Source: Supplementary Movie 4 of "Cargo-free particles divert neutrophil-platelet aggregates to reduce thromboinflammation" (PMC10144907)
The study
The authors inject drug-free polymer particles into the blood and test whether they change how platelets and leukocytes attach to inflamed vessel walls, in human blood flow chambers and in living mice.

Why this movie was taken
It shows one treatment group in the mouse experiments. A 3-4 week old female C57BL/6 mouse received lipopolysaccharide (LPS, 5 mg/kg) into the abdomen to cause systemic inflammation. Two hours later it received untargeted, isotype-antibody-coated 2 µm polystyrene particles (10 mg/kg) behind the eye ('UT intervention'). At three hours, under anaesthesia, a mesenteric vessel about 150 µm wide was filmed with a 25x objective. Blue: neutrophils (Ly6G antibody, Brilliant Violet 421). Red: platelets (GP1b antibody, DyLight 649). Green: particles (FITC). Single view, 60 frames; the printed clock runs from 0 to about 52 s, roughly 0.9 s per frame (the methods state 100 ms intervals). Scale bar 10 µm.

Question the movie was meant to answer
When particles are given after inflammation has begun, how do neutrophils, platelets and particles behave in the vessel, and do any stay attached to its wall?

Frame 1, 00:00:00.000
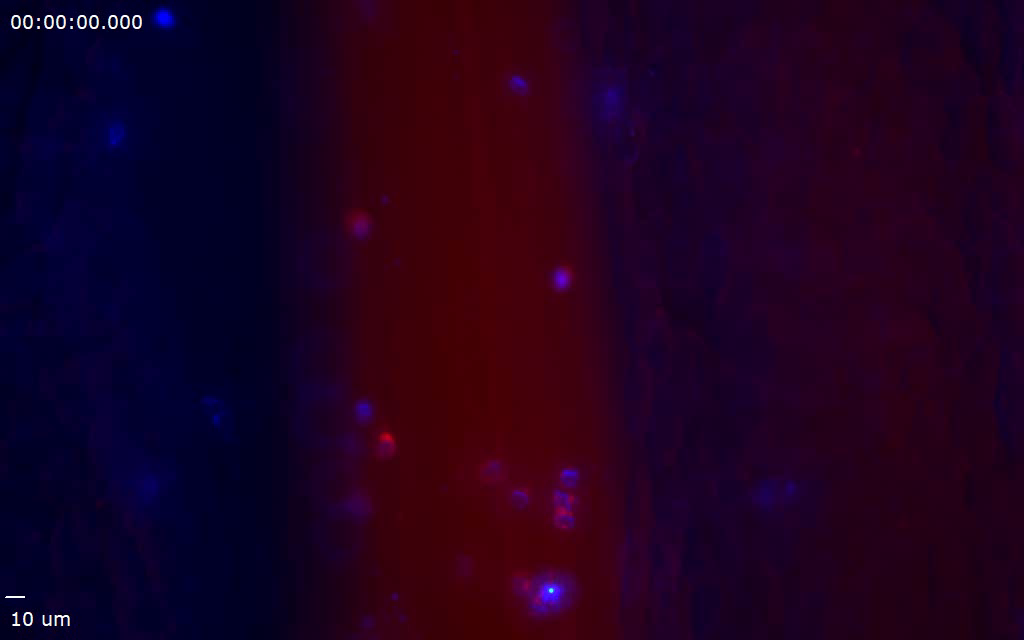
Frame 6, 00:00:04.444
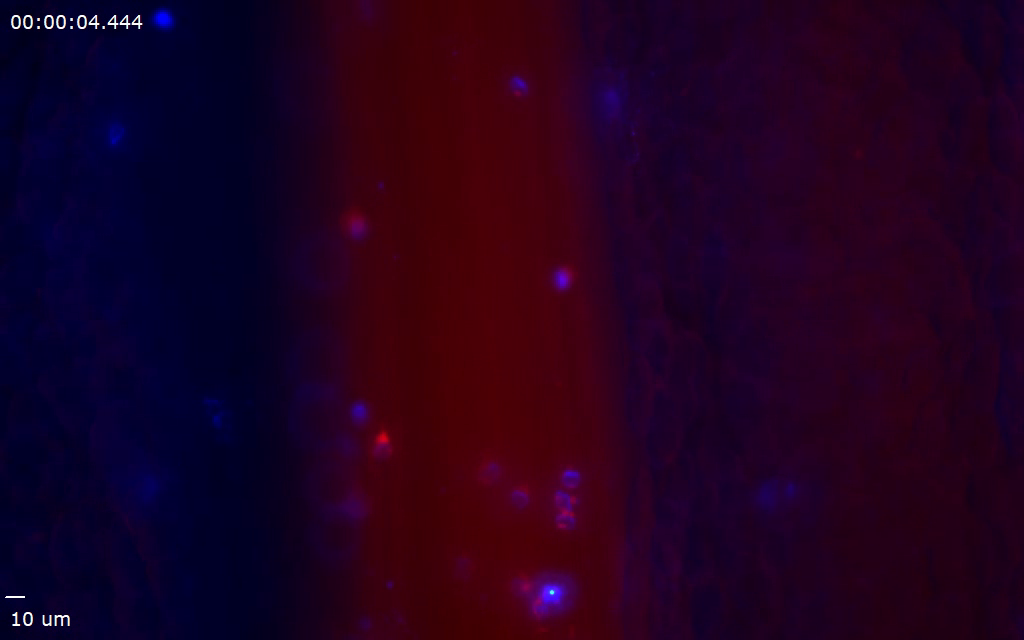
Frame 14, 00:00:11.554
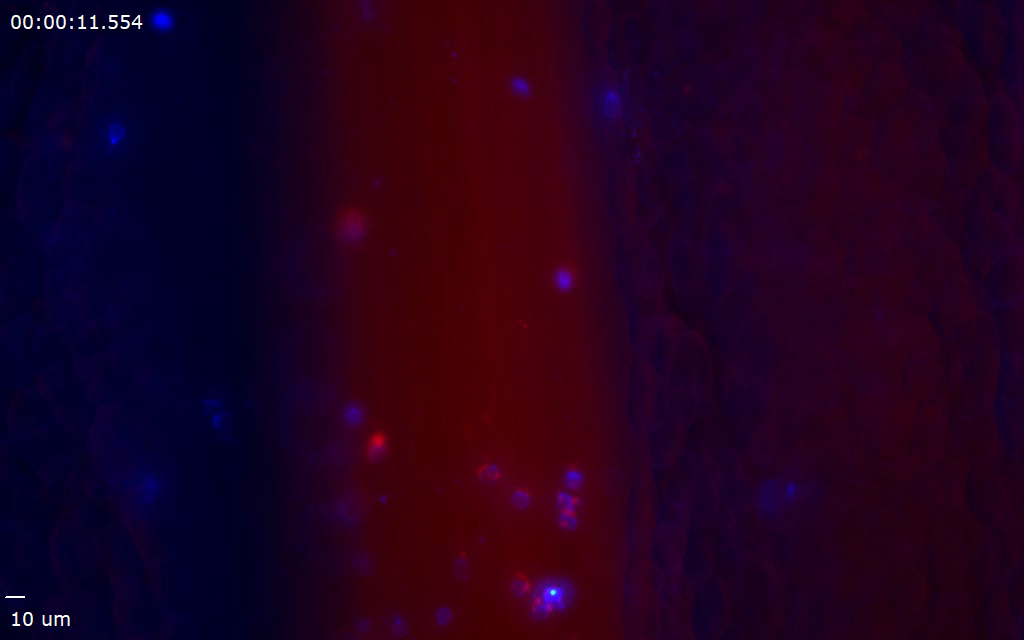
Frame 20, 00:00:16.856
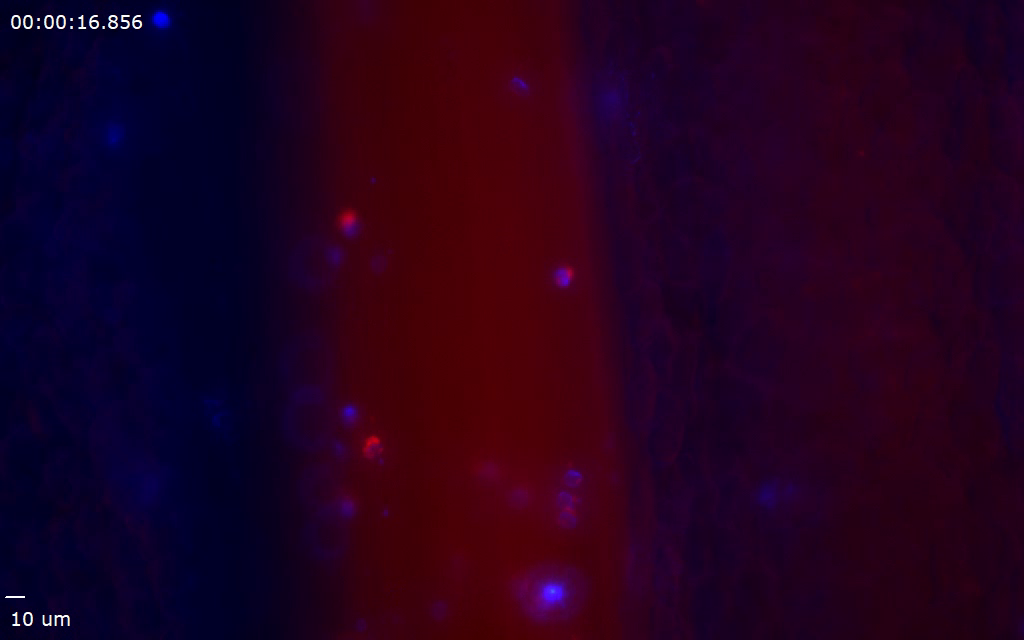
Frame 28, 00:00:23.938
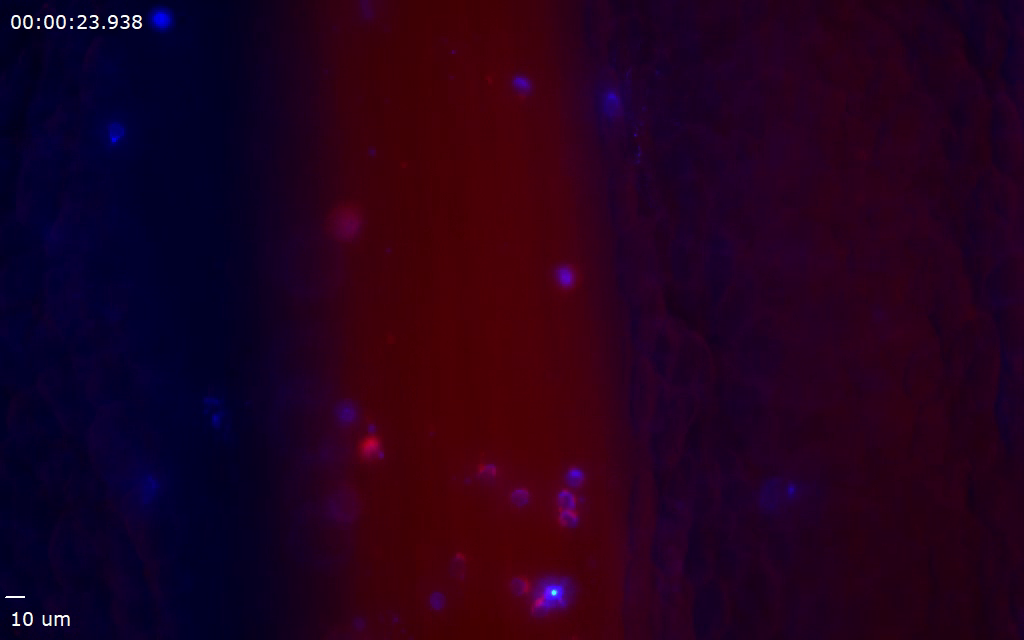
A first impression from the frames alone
Opposite-wall neutrophils move steadily apart, suggesting the vessel widens by roughly a tenth in under a minute. Seen: the neutrophils along the wall with the GPIb-capped cells (upper capped cell, lower capped cell, GPIb-poor neighbour) shift outward together by roughly a cell diameter, mostly in the first 20-25 s. The neutrophil on the opposite wall shifts slightly the other way. Their transverse separation grows by about 13% by eye. The GPIb-filled lumen edges move in the same sense, while Ly6G-positive cells in the tissue beside the vessel barely move, so simple field translation does not explain it. Note 1 put the early shifts down to vessel movement but did not follow them. Inference: the venule may be dilating, filling under rising pressure, or being flattened; wall-ward crawling is less likely because neighbours move together. A changing diameter would change wall shear during the same period in which one neutrophil lets go and speeds up.

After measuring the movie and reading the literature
Gut vessels spread sideways while being filmed
In this movie the two sides of a small mesenteric blood vessel, with white cells stuck to them, move apart by about 13% in 52 seconds, and weaker spreading was measured in all five other movies opened, but whether the vessel dilates or only flattens, and why, is untested.

The decisive tests for cause (z-stack, varied light, flow speed) cannot be run on these files. What can be tested is whether the vessel's sides really move apart. They do.

Three neutrophils stuck along the left wall travel outward by 20-23 px (about 10-11 µm), three on the opposite side by 5-8 px the other way; the distance between one such pair grows from 200 to 226 px. Ten of ten cells fit one straight line of displacement against position: 13.5% stretch across the vessel, 0.5% along it. Crawling, drift or a magnification change would not give that. A second tracking method kept the direction but changed single cells' sizes by up to 8 px, and lost the blurred ones.

Focus was the main worry. It peaks twice and then worsens, yet separation keeps rising and differs between frames of equal sharpness (frames 1, 23, 45: 200, 215, 222 px). Lumen edges widen too, but these do follow focus (-0.7).

Stuck cells also spread in three of three other movies that have enough of them: LPS-only 4.6%, early particles 6.0%, targeted particles 5.1%. In two more, the fat-cell banks beside the vessel part: 22-28 px without LPS, about 6 px after neutrophil depletion. These are weaker evidence; in the first, the banks also slide along the vessel. Lumen edges alone stay flat in the LPS-only and non-LPS movies. Still, spreading occurs without LPS or particles, so neither is needed. One vessel per group cannot make the larger value here a treatment effect.

Widening in the image plane is seen; a larger cross-section is inferred. Central cells stretch as much as others, where simple flattening would move them least, and the lumen brightens in four of six movies, but not in the other two. Settling of the loose mesentery onto the coverslip remains a serious rival. Excitation light is one candidate trigger: it relaxes mouse brain arterioles under ketamine-xylazine conditions but not isoflurane, and these mice had ketamine-xylazine. But veins did not respond in that study, and these vessels are probably venules. Handling recovery or pressure change would look the same.

I found no mention or plot in the parts of the paper read, or in Figs 4, 6 and Supplementary Fig. 6; Figs 1-3, 5 and 7 were not viewed. Vessel size scales the published counts, so a 13% change in width moves that denominator. At constant flow and a round lumen, wall shear would fall by about a third (inference; neither condition was measured). No link to the neutrophil that lets go was tested. The result is a repeatable caveat of this preparation with an unproven cause.

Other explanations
1. Flattening or settling of the exteriorised mesentery on the coverslip (inverted microscope): about 0.35-0.4. For: spreading in 6 of 6 movies, slowing course, drifting focus, no brightening in 2 of 6; in the non-LPS movie the two banks also slide along the vessel relative to each other by about 10 px, which looks like tissue settling or being pulled. Against: central strain as large as elsewhere and brightening in 4 of 6.
2. Focus or optical artefact: about 0.04. For: lumen edges follow focus (-0.7). Against: cell separation at matched sharpness still grows.
3. Field drift or stage motion: below 0.02. Both walls move outward while tissue moves a few px.
4. Neutrophils crawling toward the walls: below 0.02. Ten cells fit one linear map (r=0.99).
5. Vessel rolling about its axis: about 0.03. It would not move both lumen edges outward.
6. Particle or LPS effect as the cause: about 0.05. Spreading is seen without LPS and without particles. Whether 13.5% here versus about 5% elsewhere reflects treatment cannot be told from one vessel per group.
7. Upstream pressure change, anaesthesia, recovery from handling: share the dilation case and cannot be separated here.

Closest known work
PMC5290324 (opened by passages), the nearest: light alone dilates arterioles in mice without light-sensitive proteins; blue most effective, energy dependent; kidney flow also rises; blocked by isoflurane, compared with ketamine-xylazine. Same: mouse, short-wavelength illumination, ketamine/xylazine. Differs, and counts against it here: veins in the same field did not dilate, while these vessels hold stuck neutrophils and are probably venules (inference); and light was not varied here. Left as new: a measured in-plane spreading of large mesenteric vessels during routine adhesion recordings.
PMC8716924 (opening only): blue-light relaxation of mouse colon via Opsin 3; same kind of mechanism, other organ.
PMC7807763 (opening only): LPS and leukocyte adhesion in rat mesenteric venules; opening mentions no diameter drift.
PMC10144907 (source, opened in part): no mention found.

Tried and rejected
- Fixed-reference phase correlation of the left tissue gave about 0 shift but may lock to static shading; chained registration used.
- Automatic multi-movie tracker printed nothing; replaced by hand-seeded tracks, so cell choice was mine.
- First registration grid crashed; rerun.
- Lumen-edge width as sole measure: blur-sensitive, and flat in LPS-only and non-LPS, where cells or tissue show spreading.
- The tissR 785,488 track jumped between cells; L4 and ring tracks wander near frame 30; not used.
- In the non-LPS movie blue-channel registration of the right bank was poor (minimum correlation 0.39-0.44); red was good (0.95) and agrees in sign.
- Lumen brightness as a depth gauge: only suggestive, 4 of 6.
- Flow speed cannot be read at 0.9 s per frame.

